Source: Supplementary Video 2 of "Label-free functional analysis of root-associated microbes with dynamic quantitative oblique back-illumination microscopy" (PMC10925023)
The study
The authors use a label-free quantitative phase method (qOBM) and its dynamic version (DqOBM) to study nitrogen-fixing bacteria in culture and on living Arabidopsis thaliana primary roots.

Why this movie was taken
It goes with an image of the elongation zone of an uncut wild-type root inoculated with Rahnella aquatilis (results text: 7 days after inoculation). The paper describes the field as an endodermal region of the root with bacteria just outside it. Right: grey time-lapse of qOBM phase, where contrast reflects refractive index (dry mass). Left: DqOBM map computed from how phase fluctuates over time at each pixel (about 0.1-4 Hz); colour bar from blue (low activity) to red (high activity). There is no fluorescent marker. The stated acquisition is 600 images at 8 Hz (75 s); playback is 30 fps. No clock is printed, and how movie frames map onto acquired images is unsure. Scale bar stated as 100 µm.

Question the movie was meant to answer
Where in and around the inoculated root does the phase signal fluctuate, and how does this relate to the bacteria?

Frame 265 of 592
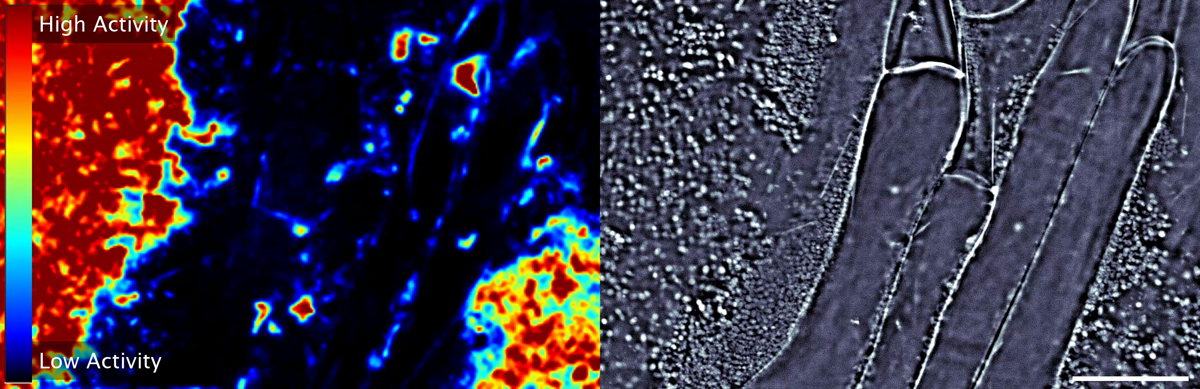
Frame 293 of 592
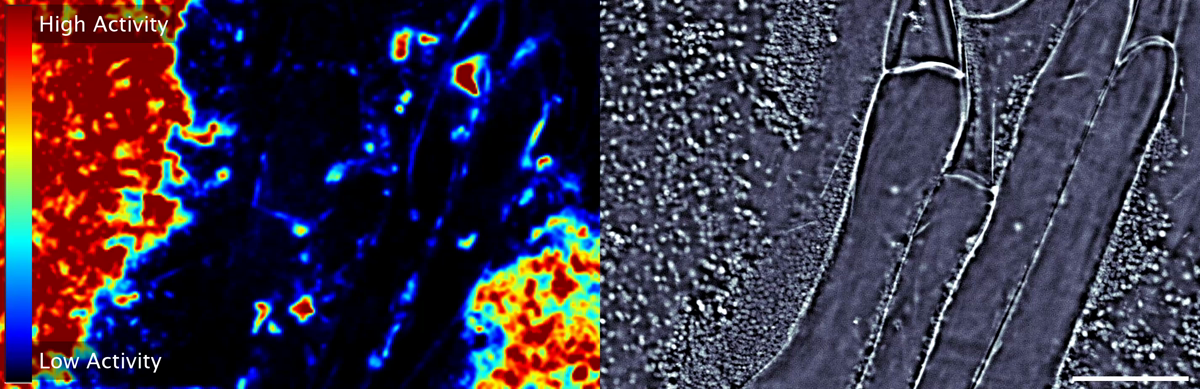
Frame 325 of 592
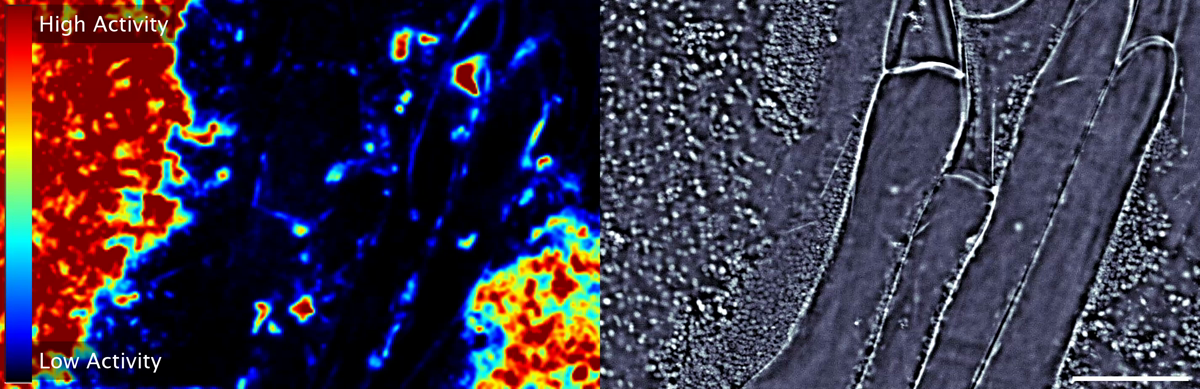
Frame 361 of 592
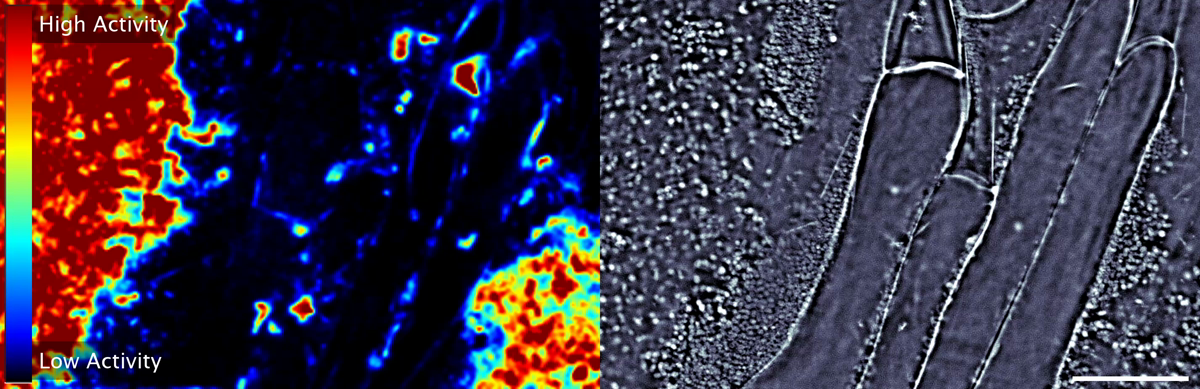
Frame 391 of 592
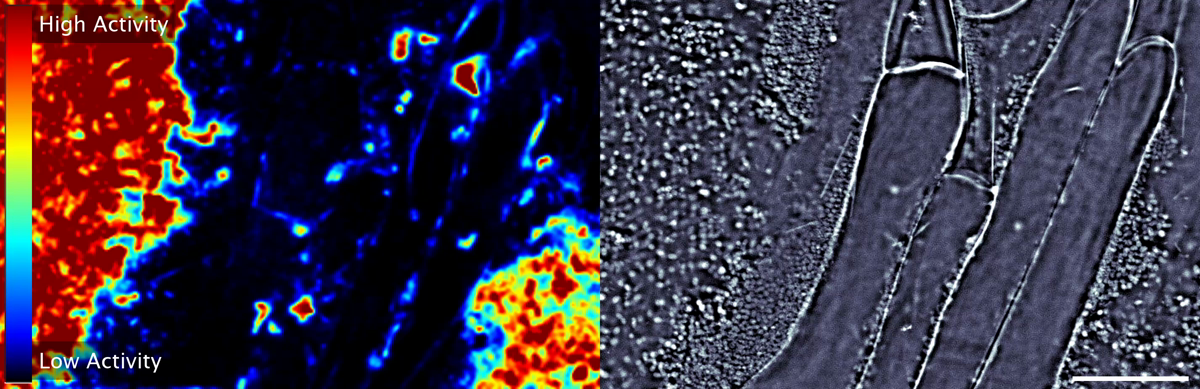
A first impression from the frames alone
Directed transport seems to switch on midway in one root cell. Seen: the strand is nearly still for over 200 frames and starts travelling at about frame 265 to 293. A wall bulge that had been still begins sliding by about frame 325 to 361 and covers about five bacterial widths by frame 571. Inference: the near-coincident onsets could reflect cell-wide reactivation of actomyosin transport, or a pull passed through the peripheral cytoplasm. Two objects cannot exclude chance.

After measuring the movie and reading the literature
Two neighbouring cells, not one transport switch
A thread of cytoplasm in one root cell creeps from the first frames and later speeds up, while the bulge that starts sliding midway sits across the wall in the neighbouring cell, so the pair does not show transport switching on in one cell.

In this living root a bright thread crosses the clear interior of one cell. By shape and behaviour it is most simply a cytoplasmic strand, though nothing is labelled. The first reader saw it stay nearly still for over 200 frames and then travel, saw a bulge on the side wall begin to slide soon after, and suggested that directed transport switched on in that cell.

What could not be tested comes first. There is one strand, one bulge and one movie; there is no actin or membrane label, no inhibitor, and no set of onset times from many cells. Cause and mechanism are therefore open.

Both objects are real. The strand does speed up about tenfold, but it was not still before. In 5 of 5 columns it moves 4.0-5.7 pixels in the first 200 frames, and a still-then-move path fits worst in 5 of 5, while root drift is at most 0.16 pixels. A second limb folds against the shared wall in frames 1-150. My first idea of one smooth exponential failed: it wins in 2 of 5 columns, and a two-speed path with breaks at frames 160-260 wins in 3. One column nearly stops for a while, so the reader's impression is understandable.

The bulge starts late, at about frame 290-315, and slides about 27 pixels in jerks. But it lies on the right of the wall at both its start and its end, in the neighbouring cell, about 290 pixels from the strand (images). That meets the reader's own refutation test.

Some evidence points the other way. A faint object on the left wall of the strand's cell creeps, pauses and then speeds up at about frame 286; two others become visible moving at about 285 and 385. A local quickening in the strand's cell is possible. These objects run opposite to the strand, and only three tracked objects date it. The change level in the bulge's cell does not rise; its fall comes mainly from the upper part, away from the bulge.

The best explanation, at about 80%, is routine strand remodelling beside an independent stop-and-go body next door. Mobile, transient strands are established, and plant organelles spend only a few per cent of their time in directed runs.

The paper describes neither object. Fig 6K and Fig S5K show the strand's sweep as a red triangle and the bulge's path as a blue streak, without comment; the phase images show that this patch follows a moving line. No strand was tracked in the other three movies, so repetition is effectively untested.

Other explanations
1) Switching-on of transport in one cell that moves both strand and bulge (first reader): ~2%. For: similar dates. Against: the bulge is in the neighbouring cell; strand moving in 5 of 5 columns beforehand.
2) Speed-up of transport within the strand's cell only, at ~240-300, without the bulge: ~12%. For: strand break at 240-260 in 3 of 5 columns; left-wall object jumps to 0.74 px/frame at ~286 and others follow. Against: both were moving earlier; the left-wall objects run opposite to the strand; only 3 faint objects; strand-free activity rises only at 401-480.
3) A shared signal or pull across the wall: ~4%. For: bulge and left-wall object start within ~15 frames. Against: ~290 px apart, no rise in change level in the bulge's cell.
4) Drift, focus change or splice: ~2%. Against: drift <=0.16 px, wall end fixed, no repeated frames before 572. Out-of-plane motion can alter which part of the strand is visible and was not measured.

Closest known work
Nearest: PMC4411111 (opened): transvacuolar strands are transient, highly mobile; the model is actomyosin control of their formation and dynamics. Same: mobile strands in Arabidopsis. Differs: fluorescent vacuole markers, cotyledon and hypocotyl, strand counts rather than a speed curve. It cites 4-D strand imaging in BY-2 (Ruthardt 2005) and stop-and-go Golgi (Nebenführ), not opened.
PMC13680970 (opened): organelles spend 2-7% of time in linear motion, 50-60% wiggling; motion mostly independent between organelles. Same: an object still for long that then runs. Differs: tobacco leaf, labelled organelles.
PMC5181587 (opened): saltatory amyloplasts and strand counts in Arabidopsis hypocotyl. Differs: organ and question.
PMC12329210 (opened by keyword): general review. PMC4591342 (abstract only): organelle speeds in tobacco.
Left as new: only a label-free speed trace of one strand in an inoculated root.

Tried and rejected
Rejected: 'one smooth exponential' for the strand (held in 2 of 5 columns). Rejected: strand still at first (worst fit in 5 of 5). Rejected: bulge in the strand's cell. Checked: frozen frames (last 20 only), drift. First bulge tracker lost it in frames 360-450 and crashed; replaced by a wider background-subtracted centroid, still sensitive to shape change, so onset is good to about +/-15 frames. Region activity detects the strand's sweep but is insensitive to faint wall objects, which needed kymographs. A check memory failure was rerun in a check. Left-wall tracks after ~frame 460 lose contrast and were ignored.
Tests needed but not possible: onset times across many cells, labelled actin or tonoplast, inhibitor, a matched uninoculated or unlit recording.

